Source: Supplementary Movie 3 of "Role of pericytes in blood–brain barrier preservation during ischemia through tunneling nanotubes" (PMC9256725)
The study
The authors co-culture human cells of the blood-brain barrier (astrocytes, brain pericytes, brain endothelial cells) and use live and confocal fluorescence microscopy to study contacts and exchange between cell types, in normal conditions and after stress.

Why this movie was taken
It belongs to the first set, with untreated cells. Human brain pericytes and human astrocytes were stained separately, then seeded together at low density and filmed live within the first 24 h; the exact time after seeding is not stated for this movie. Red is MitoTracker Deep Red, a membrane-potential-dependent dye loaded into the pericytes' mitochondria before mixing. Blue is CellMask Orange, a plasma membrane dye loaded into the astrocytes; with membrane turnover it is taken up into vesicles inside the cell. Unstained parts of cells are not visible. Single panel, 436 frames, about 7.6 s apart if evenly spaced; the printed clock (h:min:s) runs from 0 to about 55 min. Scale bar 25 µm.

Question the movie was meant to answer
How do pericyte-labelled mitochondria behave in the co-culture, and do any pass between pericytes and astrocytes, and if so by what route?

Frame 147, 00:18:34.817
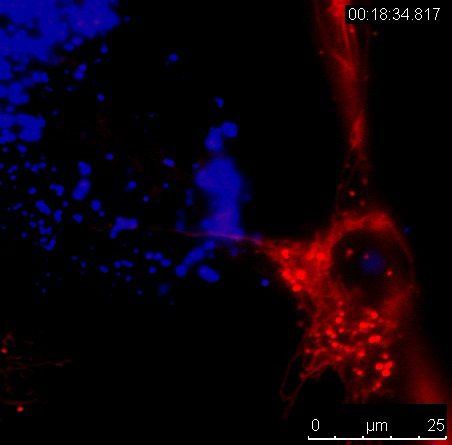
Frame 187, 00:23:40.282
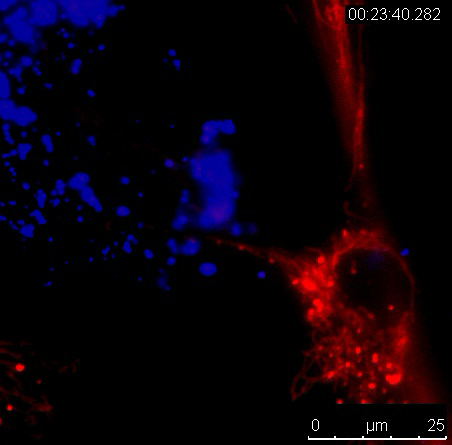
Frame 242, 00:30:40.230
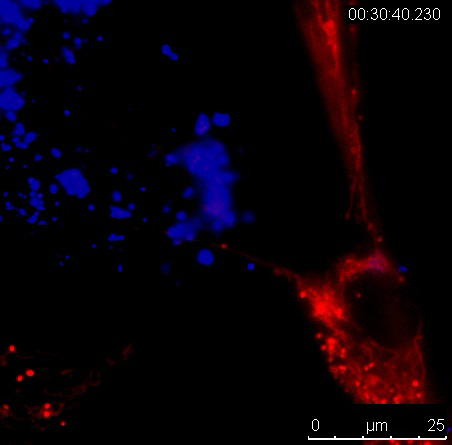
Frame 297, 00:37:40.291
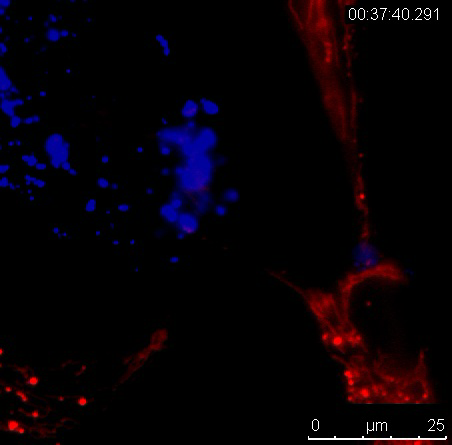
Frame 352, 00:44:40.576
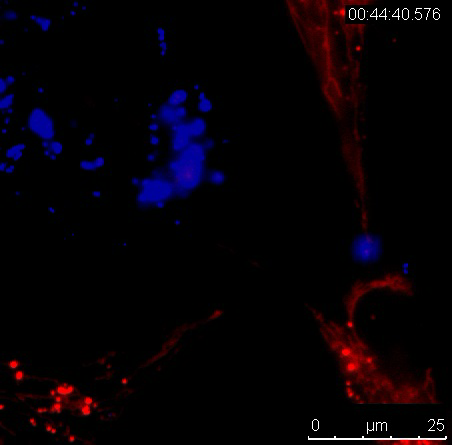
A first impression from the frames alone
A stretched pericyte strand empties and refills with mitochondria, consistent with a lasting nanotube-like link. Seen: the MitoTracker line is nearly continuous at 25 min, gaps and refills, shrinks to a stub by 36 to 38 min, then reappears at 39:27 as a fine line about 25 µm long reaching the astrocyte vesicles. It then breaks into segments that shift toward the pericyte. Inference: a membrane path outlasts its cargo, so an empty strand is not a cut strand. Nanotubes are known to form when touching cells separate, and a nanotube would be the route the experiment seeks. A retraction fibre wide enough for mitochondria looks the same. The rounded CellMask body also sharpens near 39:27, so a focus shift may explain part of the reappearance.

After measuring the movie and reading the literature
Pericyte thread empties, refills, then draws back
In one thread running from a pericyte to an astrocyte, the middle goes dark and then lights up again as mitochondria near the astrocyte spread back along it, and most of the mitochondria still visible then move back toward the pericyte.

What cannot be tested comes first: no membrane label marks the thread in this movie, so its owner, its tip and whether its mitochondria were inside the astrocyte are unknown. All counts are from one strand, with one comparison movie measured.

A pericyte draws away from an astrocyte and stays joined to its vesicle-rich edge by a thin line of mitochondria. The first reader saw the line break up, shrink to a stub, and return at about 39 min. The pixels support this with a correction: only the middle went dark.

At frames 288-291 the middle had practically no red, but a red group stayed at the far end, beside the astrocyte vesicles. One bead had run outward to that place at frames 270-273, about 0.65 um/s. At frames 295-297 one bead appears to cross the dark gap back to the stub; its identity is inferred from two positions. The line at frame 311 was then built by the far group spreading toward the pericyte, with some extension of the stub.

Focus is not the whole answer. The red nuclear rim sharpened at frames 305-311 but the astrocyte cluster did not, and the beads move along a fixed path. Bleed-through is too weak. Bleaching and a clipped background do hide dim cargo.

That an empty strand is not a cut strand is supported. In Supplementary Movie 6, which has transmitted light, mitochondria withdrew while the thread stayed visible, and only later did it recoil. 

A lasting link is less well supported. After frame 311 the far limit of red retreats, unevenly, from x185 to about x283. A second refill at frames 403-408 stops near there and mostly turns back. This suits a withdrawing process. Against a general rule, a red body stays beside the astrocyte in Movie 2, and faint far mitochondria here were lost from view rather than seen to return.

The paper shows 0-20 min of this movie as transfer through a nanotube (Fig. 1A, A3). The later return is not in that figure, the supplement text or the passages read. Two-way, saltatory mitochondrial traffic in nanotubes is published (PMC11011538), so this is a new case of a known kind. Its use is as a caution: position at the astrocyte end at one moment does not prove transfer.

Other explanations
1. Focus shift as main cause: the rim sharpened at f305-311, but the far group was visible before, beads shift along the path and the fill builds over 12 frames. About 10%; likely a contributor. 
2. Strand cut, then regrown by 39 min: a bead appears within the gap at f296 and the path is unchanged. About 5-10%; the case against it rests on one bead. 
3. Open nanotube still connected past 45 min (first reader): no far-end signal after about f350. About 15%; not directly tested. 
4. Ordinary retracting, closed-ended pericyte process over or under the astrocyte: fits the retreating limit and the Movie 6 recoil. About 60%; this is a version of the best explanation. 
5. Astrocyte-owned bridge holding donated mitochondria: blue marks only internalised vesicles, so it cannot be excluded. About 15%. 
6. Bleaching and display clipping: explain faint late segments and could exaggerate the retreat of the far limit, not the refilling. About 10% for the retreat.

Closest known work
Nearest opened: PMC11011538 (keyword passages), where mitochondria in B-lymphoma nanotubes move in one or both directions in saltatory runs with pauses, mean about 28 nm/s. Same: two-way, stop-and-go traffic. Differs: cell type, speed (our two single runs are about 0.65 and 1.2 um/s against a mean), no process withdrawal in the passages read. What is left as new is the pericyte-astrocyte case and cargo leaving before the thread does. 
PMC9256725 (source, opened): same strand, read as transfer to astrocytes. 
PMC8851476 (opened by keyword): only reference-list text returned, not informative. 
Abstracts only: PMC5833423 (mitochondria on microtubules in cardiomyocyte nanotubes, 17.5 nm/s); PMC13237313 (nanotube formation by dislodgement or protrusion); PMC13578765 and PMC10195781 (two-way transfer between cell types); PMC9786993 (retraction fibres and migrasomes).

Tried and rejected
Automatic pericyte edge and strand length: rejected, the edge hit the window limit. Simple occupied fraction: contaminated by the moving cell body. Bleed-through and duplicated frames: rejected as causes. Not run, no calls left: kymographs for Movies 2, 4, 5 and 7, a bleaching-matched test of the far limit, and a thread test in Movie 5. Whether the faint leftmost mitochondria (x95-112) stayed in the astrocyte cannot be decided.

